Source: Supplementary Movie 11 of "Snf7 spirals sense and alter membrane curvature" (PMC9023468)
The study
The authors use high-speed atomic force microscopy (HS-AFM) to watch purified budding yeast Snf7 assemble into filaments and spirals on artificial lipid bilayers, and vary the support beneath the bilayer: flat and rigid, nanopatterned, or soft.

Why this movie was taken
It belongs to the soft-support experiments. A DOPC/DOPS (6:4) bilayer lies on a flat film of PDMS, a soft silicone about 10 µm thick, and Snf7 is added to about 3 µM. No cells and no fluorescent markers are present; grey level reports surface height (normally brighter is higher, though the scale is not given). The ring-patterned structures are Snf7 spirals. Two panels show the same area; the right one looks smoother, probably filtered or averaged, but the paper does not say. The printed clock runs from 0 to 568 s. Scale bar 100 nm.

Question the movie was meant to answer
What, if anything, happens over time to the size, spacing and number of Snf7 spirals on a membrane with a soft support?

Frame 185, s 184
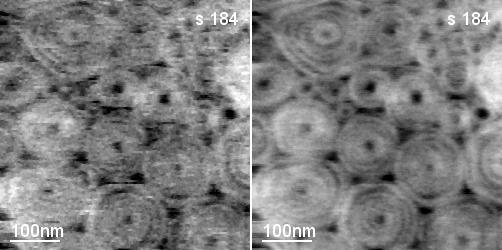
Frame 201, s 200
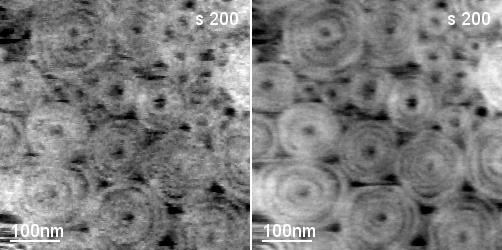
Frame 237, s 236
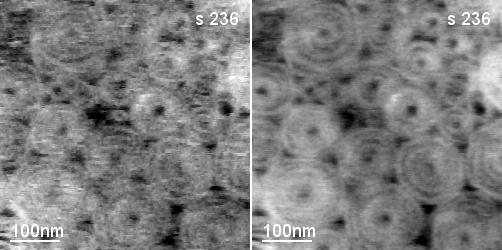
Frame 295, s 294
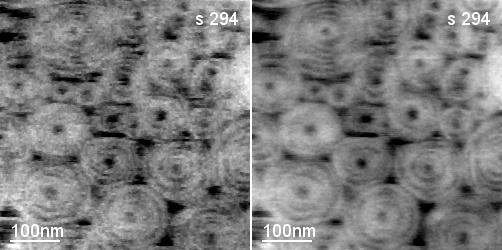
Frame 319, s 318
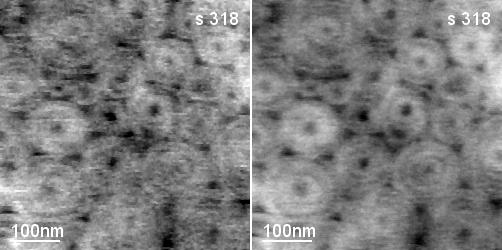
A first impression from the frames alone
A growing small coil appears to wedge two established Snf7 coils apart. Seen in frames: by eye, the centres of the partner and the coil beneath it are roughly 140 nm apart at 146-162 s and roughly 190 nm apart by 390 s. A coil about 75-80 nm wide becomes established between them. The partner ends nearer the field edge, and the lower coil has moved the other way by about 294 s. The lowest row moves much less, so uniform drift does not explain it. This qualifies the notes' statement that large coils keep their places. Inference: widening by filament winding may exert lateral pressure and do mechanical work on neighbours. Alternatively, the neighbours may have shrunk and moved first, leaving room for the small coil.

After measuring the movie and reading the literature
Coils moved apart; small coil filled the gap
In the one event examined, two neighbouring Snf7 protein coils on a soft-supported membrane moved about 54 nm further apart, but an empty gap opened between them before the small coil spread into it, so the small coil mostly filled vacated space; a minor push by it cannot be excluded.

Snf7 is a protein that winds into flat coils on membranes. Here a soft-supported membrane is crowded with coils. The first reader saw two move apart while a small coil became established between them, and suggested that its widening wedged them apart. I examined this one event; no other movie gave a clearly comparable one.

The separation is real. The partner and the coil beneath it were 137-140 nm apart until about 180 s and 192-193 nm apart at 388 s, after a peak near 202 nm. Tracking noise is about 1 nm per axis per frame. Reference coils were not perfectly still, but moved in different directions and at different times, so uniform drift does not explain it.

The wedge fails mainly on order. The lower coil shrank from 66 to about 55 nm radius by 194-206 s and moved into an empty patch beneath it. A new empty patch opened above it, deepest at 198-204 s, beyond the 1% extreme of comparable patches elsewhere. The small coil was then off to one side and about 11 nm short of touching the lower coil. Only at 204-212 s did its centre shift toward the patch and its radius reach about 42 nm. Two later steps of about 14 nm each came while it hardly widened, and in the last one gaps opened around the partner. The distance later fell by 10 nm although the small coil had not shrunk appreciably.

Some measurements go the other way. About 14 nm of separation, a quarter of the net change, coincides with the small coil's main widening at 204-216 s. Its measured radius also crept from 30 to 37 nm while the patch was opening, before reading 32 nm again. A minor push is therefore not excluded, and force cannot be read from the movie.

The left and middle coils moved downward with the lower coil, which suggested crowd-wide jumps. I tested that: 24 coincident steps against 21 expected by chance, p=0.27. It is not supported.

The source paper already gives the main explanation: old spirals shrink and new ones form in the vacated area, with these coils coloured in Fig. 7c. Its described analysis traces boundaries and areas, not centres. What remains is that three of seven tracked large coils also slid by more than 30 nm. That is modest, from one field, of unknown cause, and would need repeats on soft supports and mica.

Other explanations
1. Small coil is the main wedge (about 5%). For: overlap at t 204-216, close S1-C contact at t=218. Against: void opened first, S1 off-axis, two later steps with S1 nearly flat, gaps around P in the last step.
2. Vacated space plus a real but minor push, at most about a quarter of the change. Included in the 80%; not excluded.
3. The crowd as a whole drives the movement, for example by nucleation at top right (about 10% as main cause). For: D, F and C move down together at 160-204 s; F stepped about 14-17 nm at t 232-236 just before C and P. Against: my test for shared steps came out negative: 24 coincident step pairs among 9 coils against 21.1 expected by circular shifts, p=0.27. No stress can be read.
4. Scanner drift, distortion or a centre shifting inside its coil (about 5%). Against: opposite-sign, differently timed moves; the voids above and below C change together. P's outer edge is poorly resolved after t=284, so a core shift within P is partly possible. S1's centre fades at t 204-207, so it may be two coils; the order of gap then filling is unchanged.

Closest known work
PMC9023468 (source, opened in passages; Figs 6, 7, 8): nearest. Same field, same shrinkage and filling of vacated area. Left over: movement of coil centres and the order of events in one gap.
PMC11919738 (Vipp1 spirals, opened in passages): says Snf7 spirals are more compressible and deform into polygons; no gap-filling sequence in the passages read.
Chiaruttini et al. 2015 (loaded spiral springs, crowded Snf7 spirals): tried as PMC4706787 from memory, not in the open collection; an untested lead.
PMC8143795, PMC9612822, PMC6806514: search abstracts only; not opened.

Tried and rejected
Crowd-wide shared steps: tested and not supported (24 coincidences, 21.1 expected, p=0.27), so the claim in my first draft is withdrawn. Uniform drift: rejected. Loss of the partner's centre when blurred: rejected. Whole-azimuth radii of P and F after t about 300, and S1 radius at t 338-386 (flips to an inner ring edge): too unstable to use. Movie 10 automatic tracking merged several marks; only its median is used. Mica Movie 3: no clear outward displacement by eye around the growing coil, not measured.

